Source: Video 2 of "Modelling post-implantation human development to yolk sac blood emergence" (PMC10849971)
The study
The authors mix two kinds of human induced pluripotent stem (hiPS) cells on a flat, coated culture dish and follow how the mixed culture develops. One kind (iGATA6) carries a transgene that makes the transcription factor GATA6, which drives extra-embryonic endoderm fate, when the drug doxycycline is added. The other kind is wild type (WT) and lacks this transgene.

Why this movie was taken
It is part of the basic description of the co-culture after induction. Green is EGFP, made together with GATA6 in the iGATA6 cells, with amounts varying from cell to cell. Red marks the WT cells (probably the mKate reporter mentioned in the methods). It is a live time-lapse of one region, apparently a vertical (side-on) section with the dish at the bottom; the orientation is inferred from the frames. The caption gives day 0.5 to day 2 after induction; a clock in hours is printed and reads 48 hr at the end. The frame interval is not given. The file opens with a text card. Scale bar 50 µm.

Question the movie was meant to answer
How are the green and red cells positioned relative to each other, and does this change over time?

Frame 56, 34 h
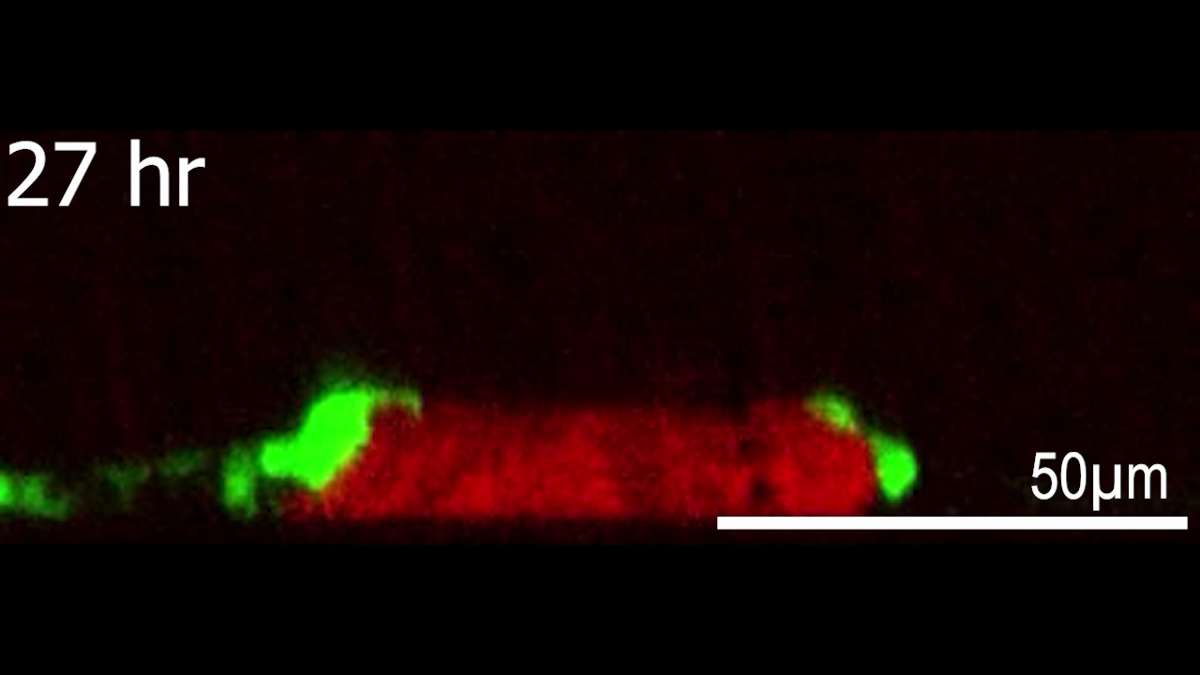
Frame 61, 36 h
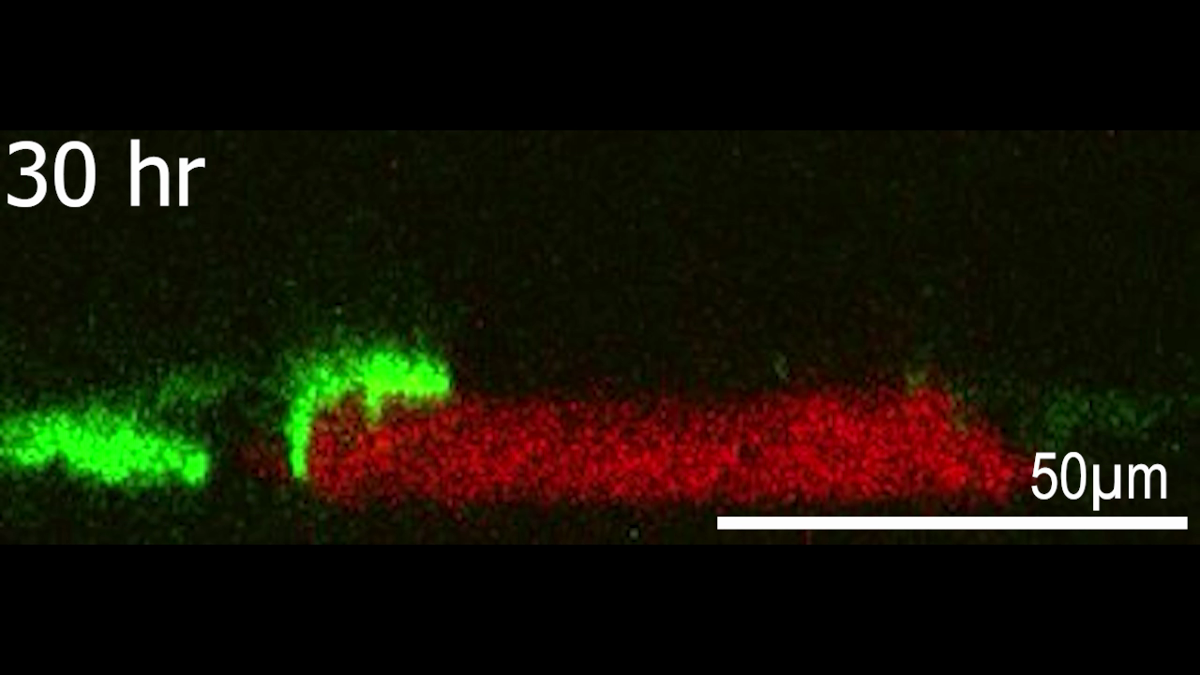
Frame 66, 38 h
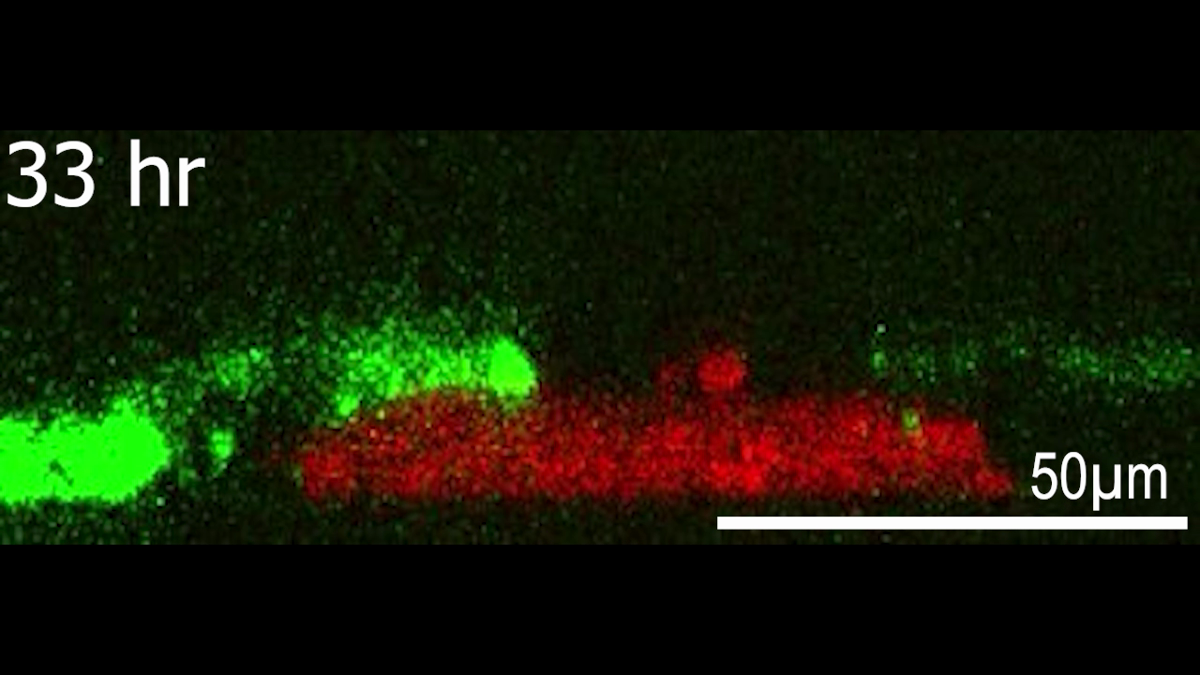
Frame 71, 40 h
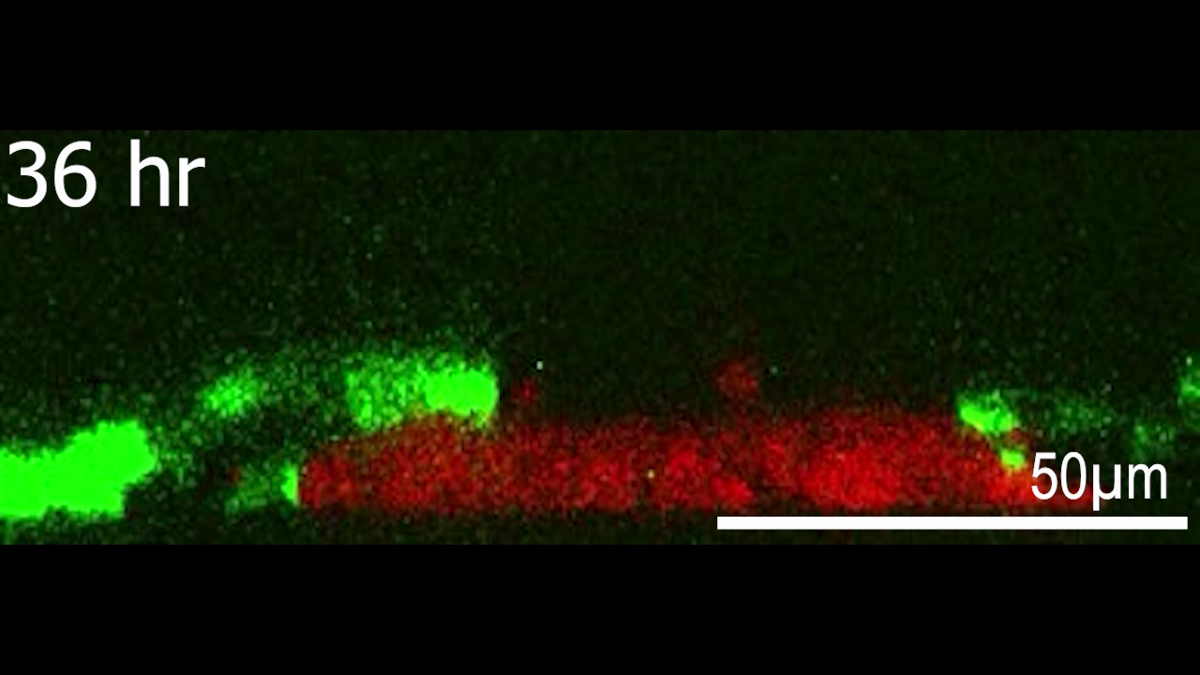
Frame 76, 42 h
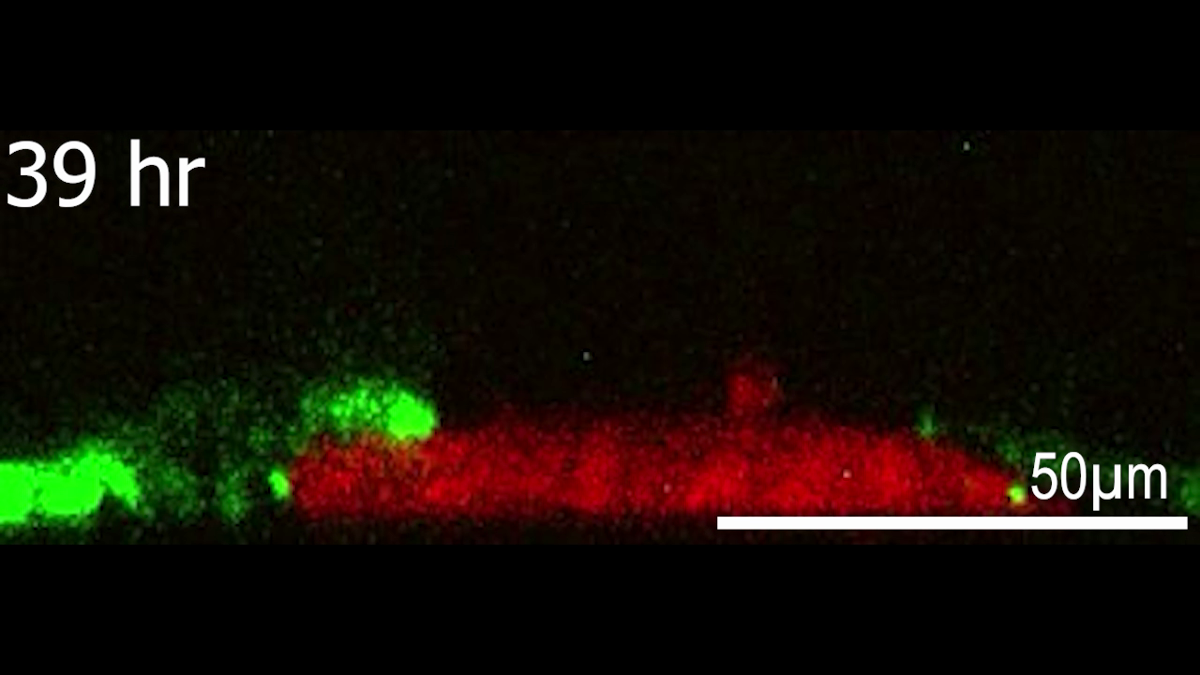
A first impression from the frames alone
Possible switch from a static cover to a large-amplitude advance and retreat after about 27 h. Seen: the cover tip barely moves from 12 to 27 h, then advances about 9 µm (30-33 h), falls back about 4 and 7 µm (33-39 h), advances about 7 µm (39-42 h) and extends again by 45 h, while the disc edge beneath shifts by about 1 µm in each step. Inference: iGATA6 cells may gain motility late, perhaps as endoderm programmes and their own matrix mature, or the wild-type apical surface may become less repellent. Back-and-forth movement suggests weak or intermittent grip until neighbouring iGATA6 cells link. The image grain changes at 30 h, at about the same time, so a changed section or settings is a serious alternative for the onset but explains repeated reversals less well.

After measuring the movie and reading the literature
Endoderm cover's late switch coincides with image break
In one disc, the green sheet's edge sits further back in two of five later time steps, but its supposed switch from still to moving falls on an abrupt change in the images, one of the two covers was already moving inward before it, and a second movie shows no clear speed-up at that time.

The movie shows endoderm-like iGATA6 cells closing over one wild-type disc. The first reader saw a still cover until about 27 h, then large swings, and inferred a late gain of motility. The decisive test, tracked cells in full stacks, cannot be run here; what follows rests on one section of one disc, 13 images 3 h apart.

The swings are partly sound. The left cover's tip sits further back in 2 of 5 steps between 30 and 45 h. The 36-39 h retreat, about 7 µm, holds at every threshold from 60 to 210 and at half-maximum. The 33-36 h retreat vanishes at a very low threshold. The disc's left edge stays within 2 µm, so sideways drift is not the cause.

The switch does not stand. First, only one of the two covers was still before 27 h: the right one moved inward 7.7 µm. Second, the onset falls on a break. Between 27 and 30 h the overlap of the green masks, each scaled to its own peak, is 0.26, the lowest of 12 steps (0.57-0.67 before, 0.42-0.56 after). The green noise grain and background change, and the disc is suddenly 14 µm wider. Against this, whole-panel red correlation is not exceptional at that step (0.91), and the left edge looks continuous, so it is probably the same disc. A changed section or changed settings is inferred; the break itself is seen. Third, in Video 1 the green pattern beside about 22-30 discs moves 4.6-4.9 µm per 30 min in every 3 h bin from 24 to 42 h, with no step up. Far from discs there is a slight rise, 5.4 to 6.0, between 30 and 39 h. Video 1 cannot resolve cells on disc tops, so a change confined to them is not excluded; I leave it about 12%.

The cause of the reversals is untested. A bright blob at the tip in all six images favours the same cells; the coming and going of right-flank green favours cells crossing the plane. I hold these about equal.

The paper already gives confinement then migration, labelling 30 h 'Confinement' and day 2 'Migration'. In the text, figures and supplements I read it does not mention reversals or an imaging change. Mouse primitive endoderm is known to extend and retract protrusions of about 13 µm. What remains is one firm retreat in one section, and a caution: do not compare speeds across 27-30 h in this movie.

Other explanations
1. At least one true retreat of the same leading cell or cells, with no timed switch (~45%; can hold together with the best explanation). For: a bright blob 4-6 µm tall at the tip in all 6 images; disc edge fixed. Against: 3 h gaps; blob area varies 14-63 µm2 under changing display gain. Untested: cell identity.
2. Different cells, or a sideways-moving edge, crossing one section (~45%). For: right-flank green comes and goes, 0, 2, 28, 3, 13, 18 µm2; a red bump shifts 2.4-2.9 µm per step. Against: similar tip shape. Untested: neighbouring sections.
3. True late gain of motility on the disc (~12%). For: left tip still, then moving; paper's laminin rises day 1 to day 2; Video 1 cannot exclude a change on disc tops. Against: onset on the break, right cover moving earlier, no step near discs.
4. Threshold or gain artefact making the reversals (<5% for 36-39 h; higher for 33-36 h, where threshold 25 keeps the front at 58.5 µm).
5. Rigid drift of the image (<5%): disc edge fixed within 2 µm.

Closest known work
Nearest: PMC10849971 (source, opened): same movie; reports confinement then migration. What is left as new: only the retreat steps of one cover in one section.
PMC11906357 (passages opened): mouse primitive endoderm cells migrate with protrusions averaging 13.4 µm, defined as extending then retracting, and deposit matrix. Same: extension and retraction of similar size in the equivalent lineage. Differs: mouse, inner cell mass, tracked cells, protrusions not a cover front.
PMC8896887 (passages opened): primitive endoderm shows more surface fluctuation, mainly blebs, tied to sorting. Differs: no cover front.
PMC10584688 (passages opened): induced hypoblast-like human cells with WT; no edge dynamics in those passages.
PMC10849967, PMC9481465: search openings only.

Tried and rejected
Threshold dependence: 36-39 h retreat robust, 33-36 h retreat lost at threshold 25, early tips threshold-sensitive. Rigid drift: rejected by disc edge. Red texture matching: lowest at 27-30 h (0.41) but later steps 0.55-0.85, so later section shifts neither shown nor excluded; whole-panel red correlation does not single out the break. Right edge remeasured above the text, replacing 17 µm by 14 µm. Video 1 with large patches gave a fall, 9.7 at 8 h to about 4 at 28-40 h and 2.7 µm per 30 min at 48 h; with small patches speed is flat from 24 to 45 h, so a steady fall after 24 h is not claimed. Phase matching there failed after 24 h. One Video 1 disc has a green patch inside its outline from about 23 h; above or inside cannot be told, not counted. Scripts that failed or gave nothing: checks.

